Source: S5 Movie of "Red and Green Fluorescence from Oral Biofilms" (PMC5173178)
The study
The authors grow mixed-species oral biofilms from human donors' saliva in a microfluidic flow system (BioFlux) and record biomass and natural red and green fluorescence in real time, under simulated gingivitis (serum) or caries (sucrose) conditions.

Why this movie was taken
It is the typical example for the sucrose, aerobic condition. Saliva was left in the channel for 1 h at 37°C for attachment, then artificial saliva medium with 0.2% sucrose was flowed through at 0.5 dyn/cm2. The inoculum can also carry buccal (epithelial) cells. Single panel: grey is brightfield; the green overlay is autofluorescence (excitation 405 nm, emission 520 nm), with no dye or label added. Brightness and contrast were adjusted for display. 20x objective; channels are 75x350 µm, and the image height is said to match the channel width; no scale bar. The paper states one image every 10 min for 12 h, but the file has 121 frames, so the real frame interval is unsure. The donor is not stated.

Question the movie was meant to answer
How do the amount and arrangement of material in the channel and its green fluorescence change, if at all, over time, and where is the fluorescence located?

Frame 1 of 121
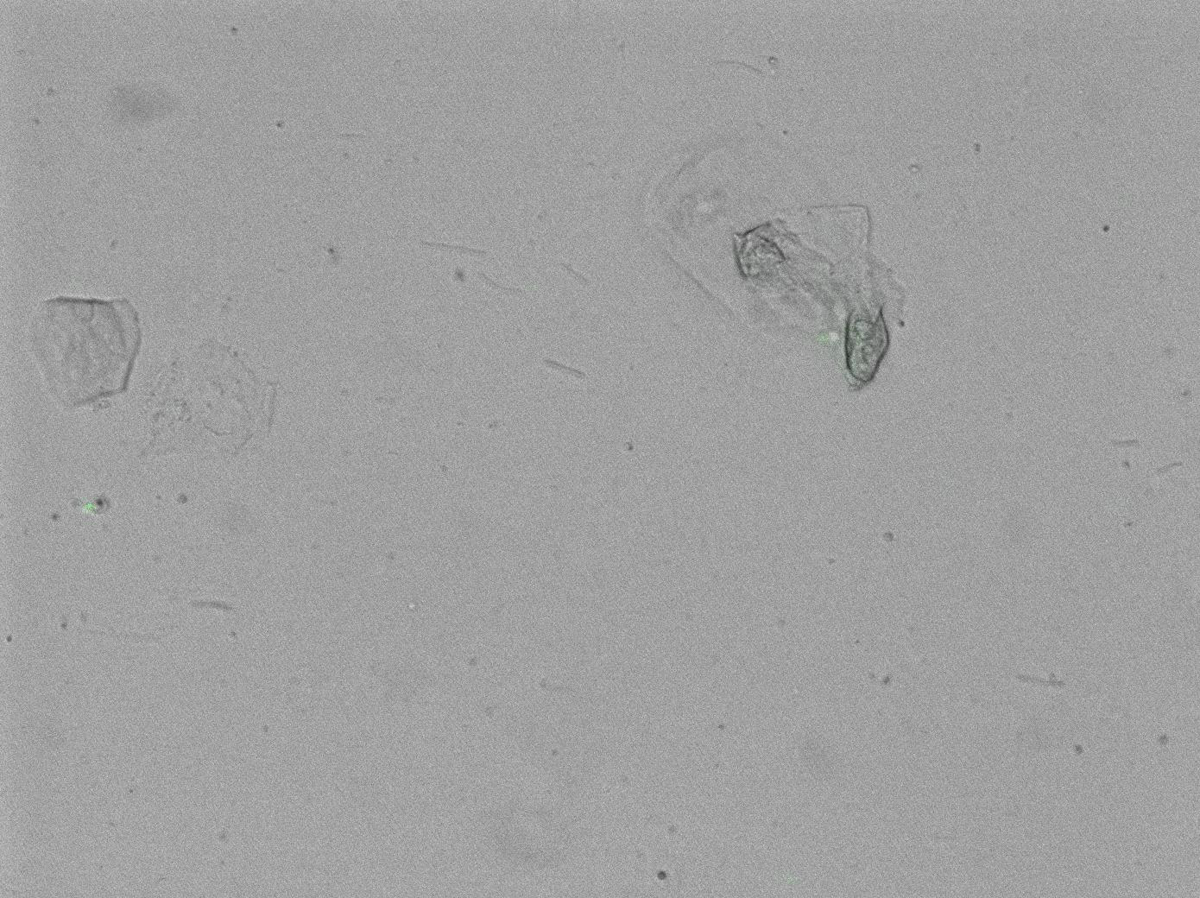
Salivary bacteria are starting to build a biofilm on a bare channel wall. Oral biofilms form when early colonisers, largely streptococci in other studies, attach, divide, and recruit other species. With sucrose, streptococcal glucosyltransferases typically make sticky glucans that bind cells together, while fermentation yields acid. Steady flow supplies sugar and shears away loosely held cells. The experiment asks how much biomass accumulates, how it is arranged, and whether and where it autofluoresces green. With no dye added, that light must come from the material itself, perhaps from flavins, which emit near 520 nm.

At this point the community is barely seeded. Most of the wall is empty, with scattered specks that may be single bacteria, small clumps or salivary debris, and no continuous film or obvious microcolonies. The largest objects are thin, polygonal, folded sheets, probably shed buccal squames; if the image height spans 350 µm, the isolated one is about 40 µm across, a fitting size. They could carry bacteria in and offer attachment sites, but no dense colonies are resolved on them. Green emission is confined to a small particle near the isolated squames and the folded end of the squame cluster. Most specks and squame surfaces lack detectable signal, so the fluorescence present is local, brought in with the inoculum rather than made by a mature biofilm.

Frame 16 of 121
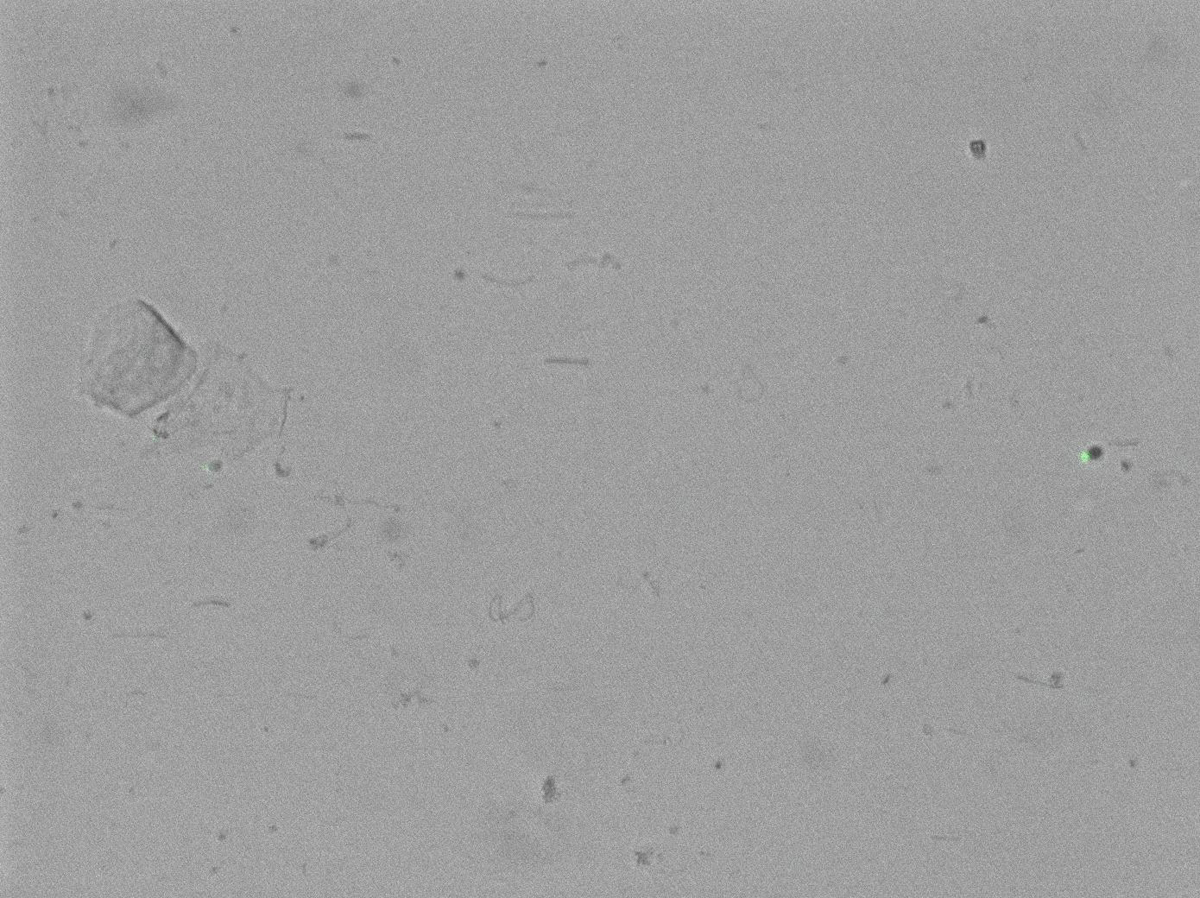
The community is moving from sorting by flow to early growth on the wall. Flow apparently carried off the loosely held squame cluster within the first interval, along with its fluorescence and the fluorescent particle near the other squames. The thicker remaining squame then pivoted and slid about 20 µm downstream against its thin neighbour between frames 6 and 7 and stayed there, suggesting that it was only partly anchored.

Later, attached material builds up in place. One fixed speck enlarges steadily into a compact clump, another appears and thickens, and a looped strand and short chains become clearer. This gradual enlargement favours division, probably with glucan helping daughter cells stay together, although capture of drifting cells could add to it. Small deposits also collect beside the squames, but most of the wall is still bare.

Growing clumps show no detectable green autofluorescence. The bright signal belongs to a newly arrived dark particle; its slight offset probably reflects channel misalignment. Biomass is therefore increasing before fluorescence.

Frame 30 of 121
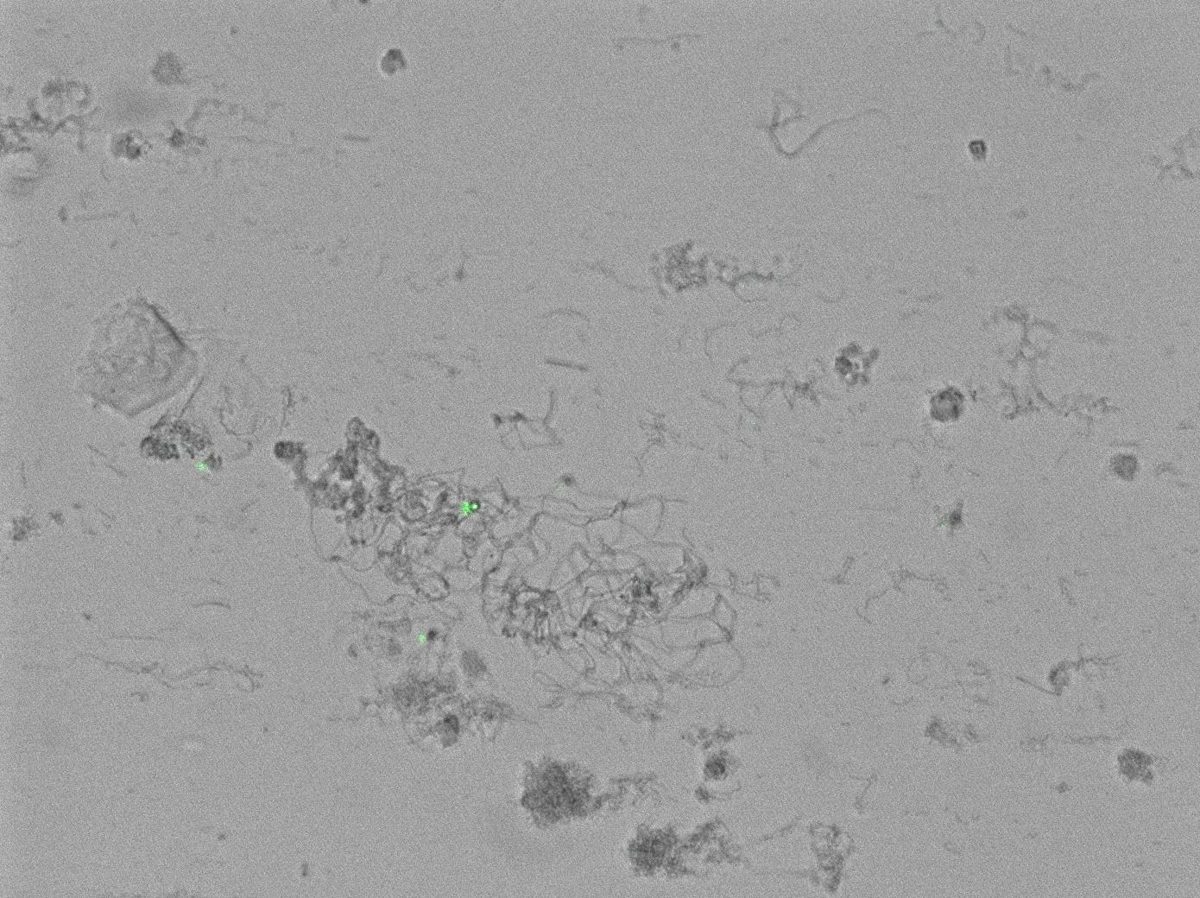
The attached bacteria have entered rapid growth, and the community now shows distinct architectures. The looped strand lengthens between fixed neighbours, more than tripling its span from frame 16 to 21, then throws out new loops and merges with a neighbouring tangle by frame 30. Lengthening throughout the loops strengthens the case for division over capture: daughter cells probably stay linked in chains, as many oral streptococci do, and growth between sticking points makes each chain buckle. Other founders form compact, fuzzy microcolonies, perhaps because their cells separate differently or are held by more glucan. Strands trail from the same side of several colonies, suggesting that flow draws them downstream.

Deposits beside the squames also thicken, but much of the wall remains open. Autofluorescence does not follow this growth: the earlier bright particle is gone by frame 18, and later signal stays at isolated spots, mostly beside dark particles, including one newly seen in the tangle at frame 30. These are probably trapped cells or debris, since the chains and microcolonies themselves show no detectable signal.

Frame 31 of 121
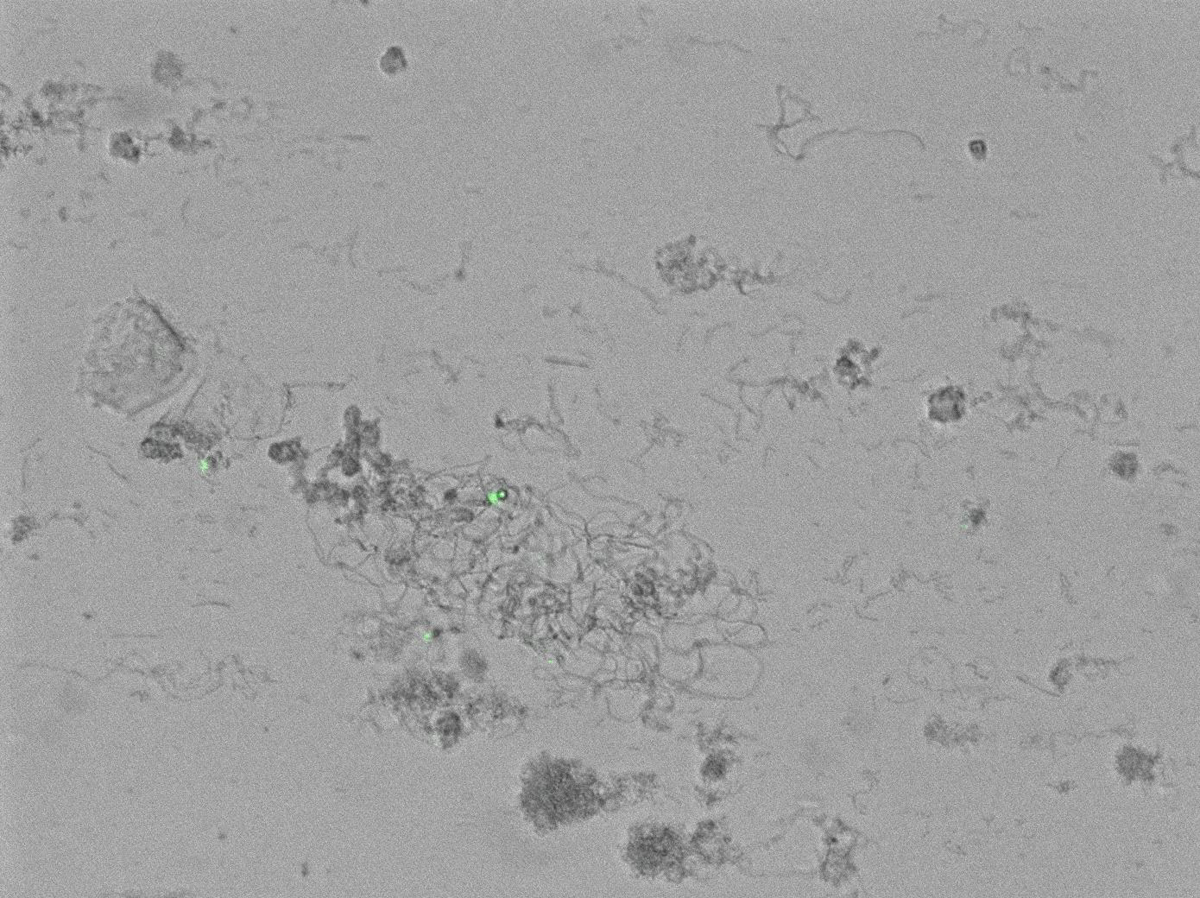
The tangle is reorganising as its chains lengthen between points where they stick to the wall. In one interval, chains have filled much of the gap between its two dense halves, and new loops bulge from its upper downstream edge, while the dense knots at both ends barely move. The trapped fluorescent particle acts as a tracer: it shifts roughly 10 µm, mostly downstream, relative to those knots and to neighbouring colonies. Loose chains are therefore probably pushed by growth and dragged by flow, while anchored parts resist. A thin chain away from the tangle also extends its curved tail, which favours division within chains over capture, though slack pulled out by flow could contribute.

The compact microcolonies widen only slightly and stay put, consistent with tighter cohesion.

Autofluorescence still does not track biomass. It travels with the displaced particle, and a faint new spot at the tangle's lower edge may be another trapped particle or noise; the lengthening chains show no detectable signal.

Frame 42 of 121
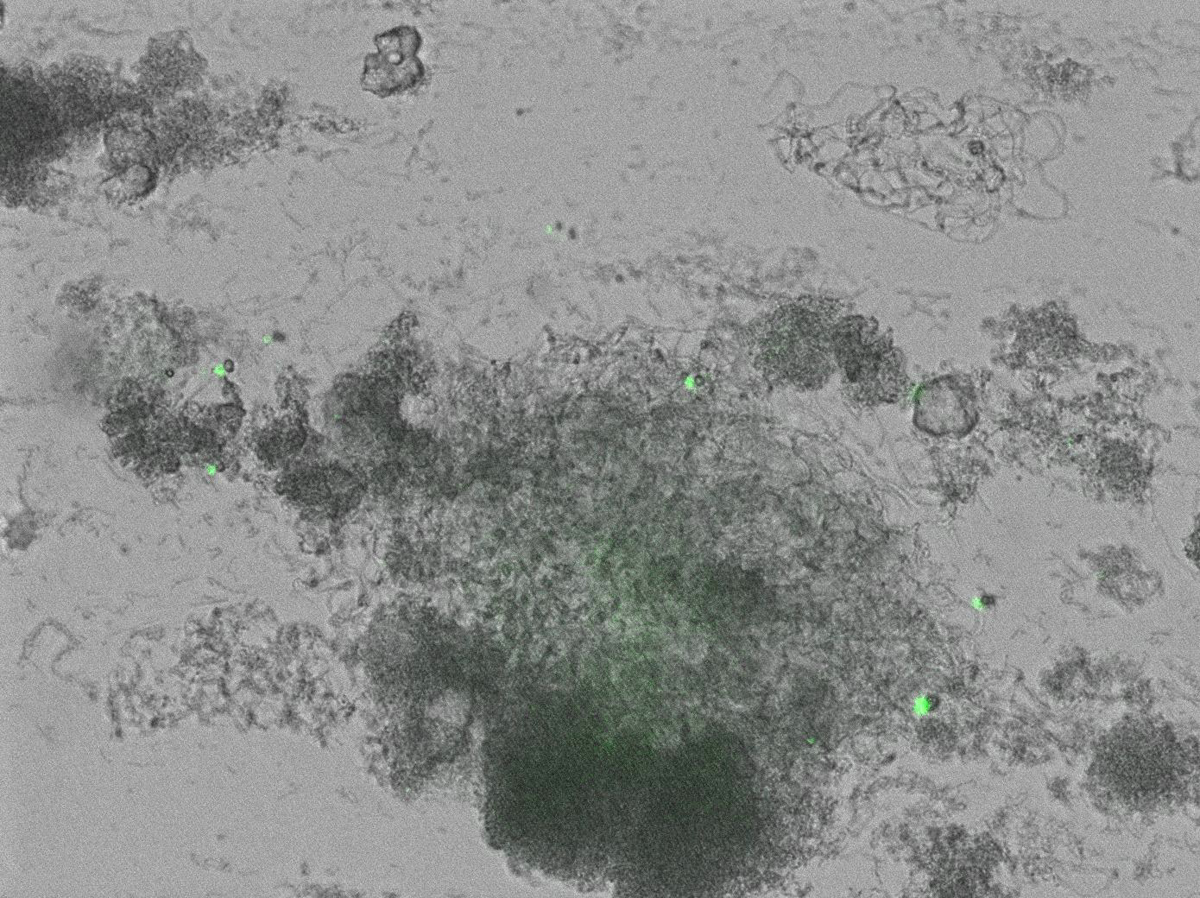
The biofilm has passed from separate founders to a thick, joined community, and diffuse green autofluorescence now comes from the biomass itself. Chains fill the tangle and spread outward while the two compact colonies below widen, fuse and merge with it. The trapped fluorescent particle rides the tangle's growing edge about 75 µm downstream and 45 µm across the flow, while a second particle on the opposite edge moves outward the other way after frame 38. Movement away from the core on both sides suggests that chain growth, rather than drag alone, is probably pushing. Cohesion has limits: late in the interval, one microcolony shifts about 30 µm against its downstream neighbour, probably pushed or sheared partly loose.

Diffuse signal starts faintly in the compact colonies near frame 35, reaches the tangle's core by about frame 38 and is clear in both by frames 40–42. The thinner, isolated chain network stays dark, so detectability probably requires thickness, with weak emitters such as flavins summing through depth. Yet the much denser fused colonies are no brighter than the core, so light attenuation, species or metabolic state may also matter.

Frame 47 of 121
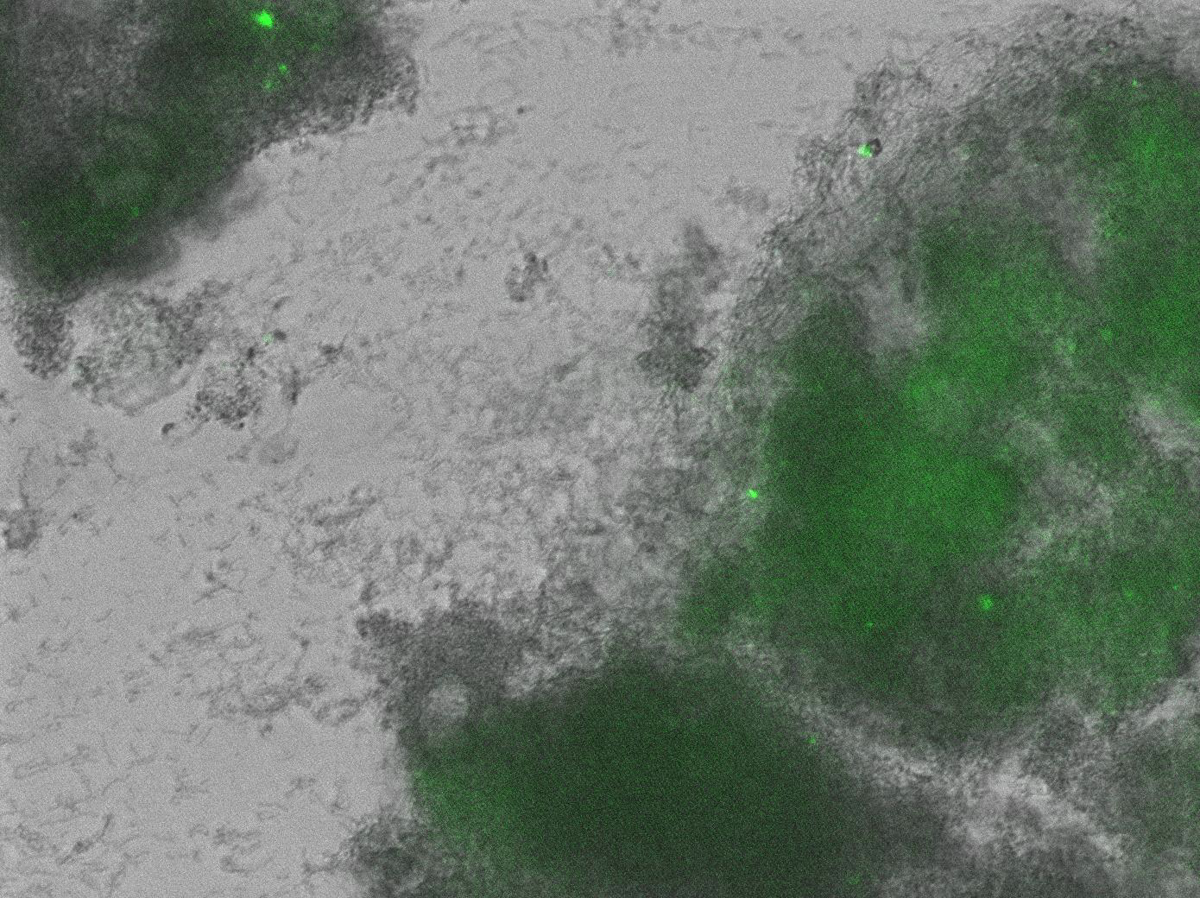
The biofilm fails mechanically: a sheet sloughs and piles up, after several intervals of steady growth. Through frame 46 the tangle thickens, the lower colony widens, and diffuse autofluorescence strengthens, while a fluorescent mass lodges at the downstream edge from frame 45. Then, within one interval, far too fast for growth, the upstream half of the tangle and most of its flanking clumps vanish. Dense masses now fill the downstream side and the upper upstream corner.

The lower colony and the pore beside it stay put, so the field did not shift; that colony is held more firmly. The thick squame also stays, stripped of the clump that had overgrown its lower edge but still carrying grains, and a small fluorescent particle beside it does not move. Scattered cells and a thin film remain where the tangle stood, so the break probably ran partly within the biofilm, leaving a basal layer. Greater drag on thicker biomass, or collision with material from upstream, could have triggered it.

The downstream mass is the brightest diffuse emitter yet. Folding or stacking would sum weak emission through depth, supporting the thickness explanation, although imported, already brighter biomass could contribute.

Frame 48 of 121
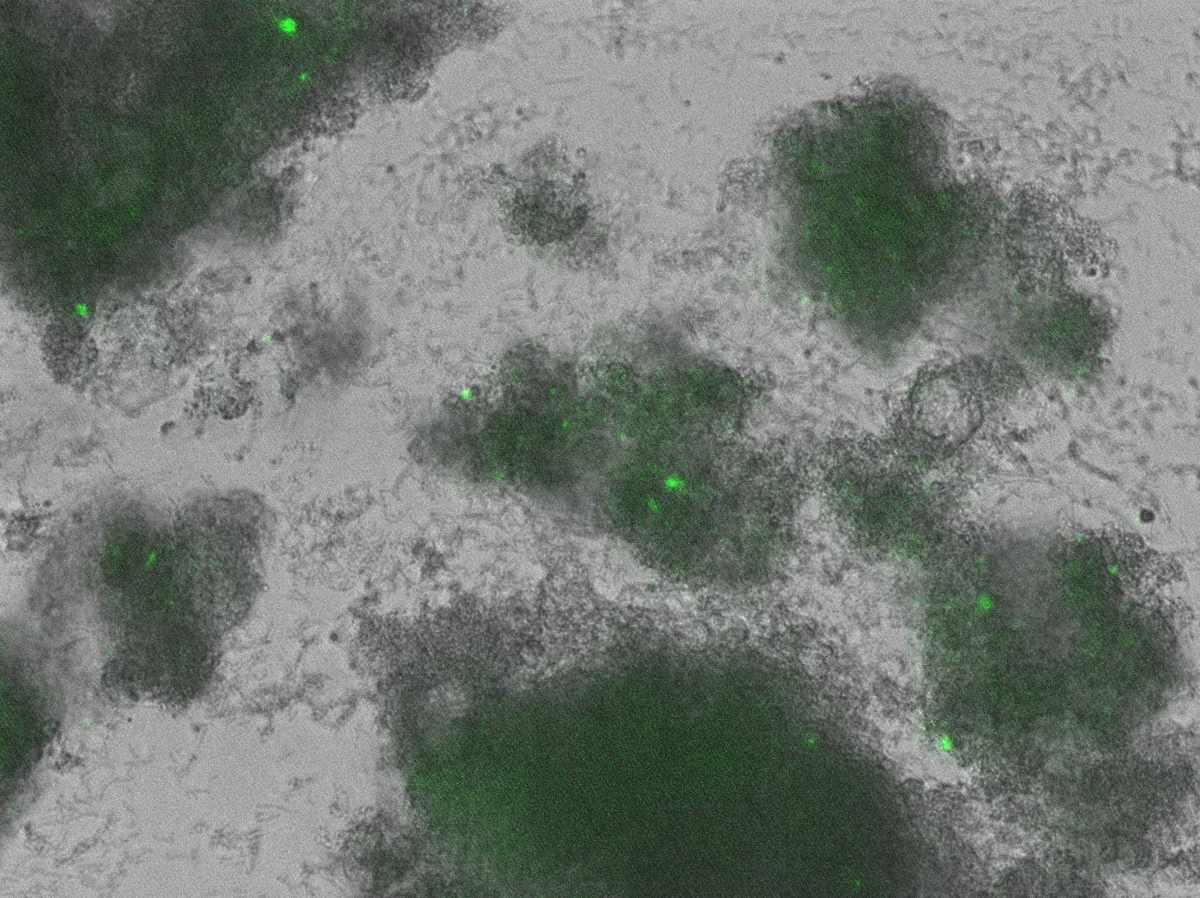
The sloughed biomass is now being broken up and replaced, so the downstream pile was only a temporary deposit. Within one interval most of it has gone, leaving sparse cells, short chains and separate ragged clumps. A fluorescent particle in its lower part holds position, so at least some of that biomass probably stayed anchored.

Meanwhile, new clumps occupy the central and upstream wall that was nearly bare. They appear too large and too suddenly for growth, so they were probably shed upstream and recaptured, perhaps helped by sticky glucan and the residual basal film. The corner mass creeps about 10 µm downstream, carrying two embedded particles together, as expected of a cohesive but weakly attached body. The lower colony again resists.

Diffuse autofluorescence falls where the pile left and appears within the arriving clumps, while exposed residual cells show none. Signal therefore follows thick biomass, and its loss here reflects removal rather than a demonstrated metabolic change.

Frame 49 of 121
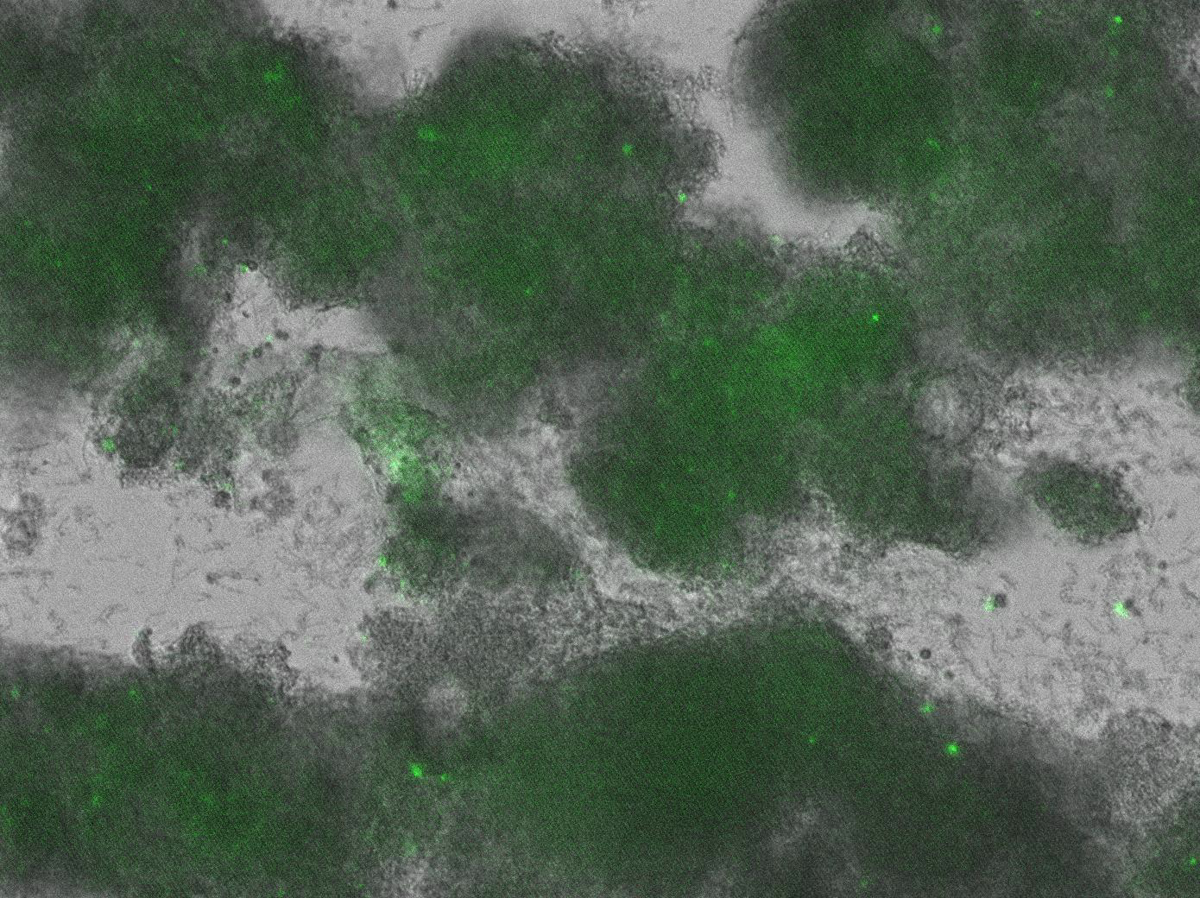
Large pieces of biofilm are now lodging and joining across the field, so recapture outpaces loss in this interval. Thick masses span much of the upper half, and a new mass abuts the lower colony's upstream side. Growth could not supply this much in one interval; biomass probably tore loose upstream, slid in and caught on material already attached, including the corner mass. The lower colony, its pore and a ring-shaped structure near the central clumps keep their positions, marking a firmly held base.

Elsewhere removal continues: the isolated upstream clump and much of the downstream one are gone, exposing sparse cells. Open lanes remain between the masses, where flow is probably concentrated and scours the wall.

Diffuse autofluorescence again arrives with thick biomass. However, a small, thin, wrinkled patch outshines much thicker masses, so thickness cannot be the only control. It may be a bacteria-laden squame or a locally stronger emitter; its identity is unresolved.

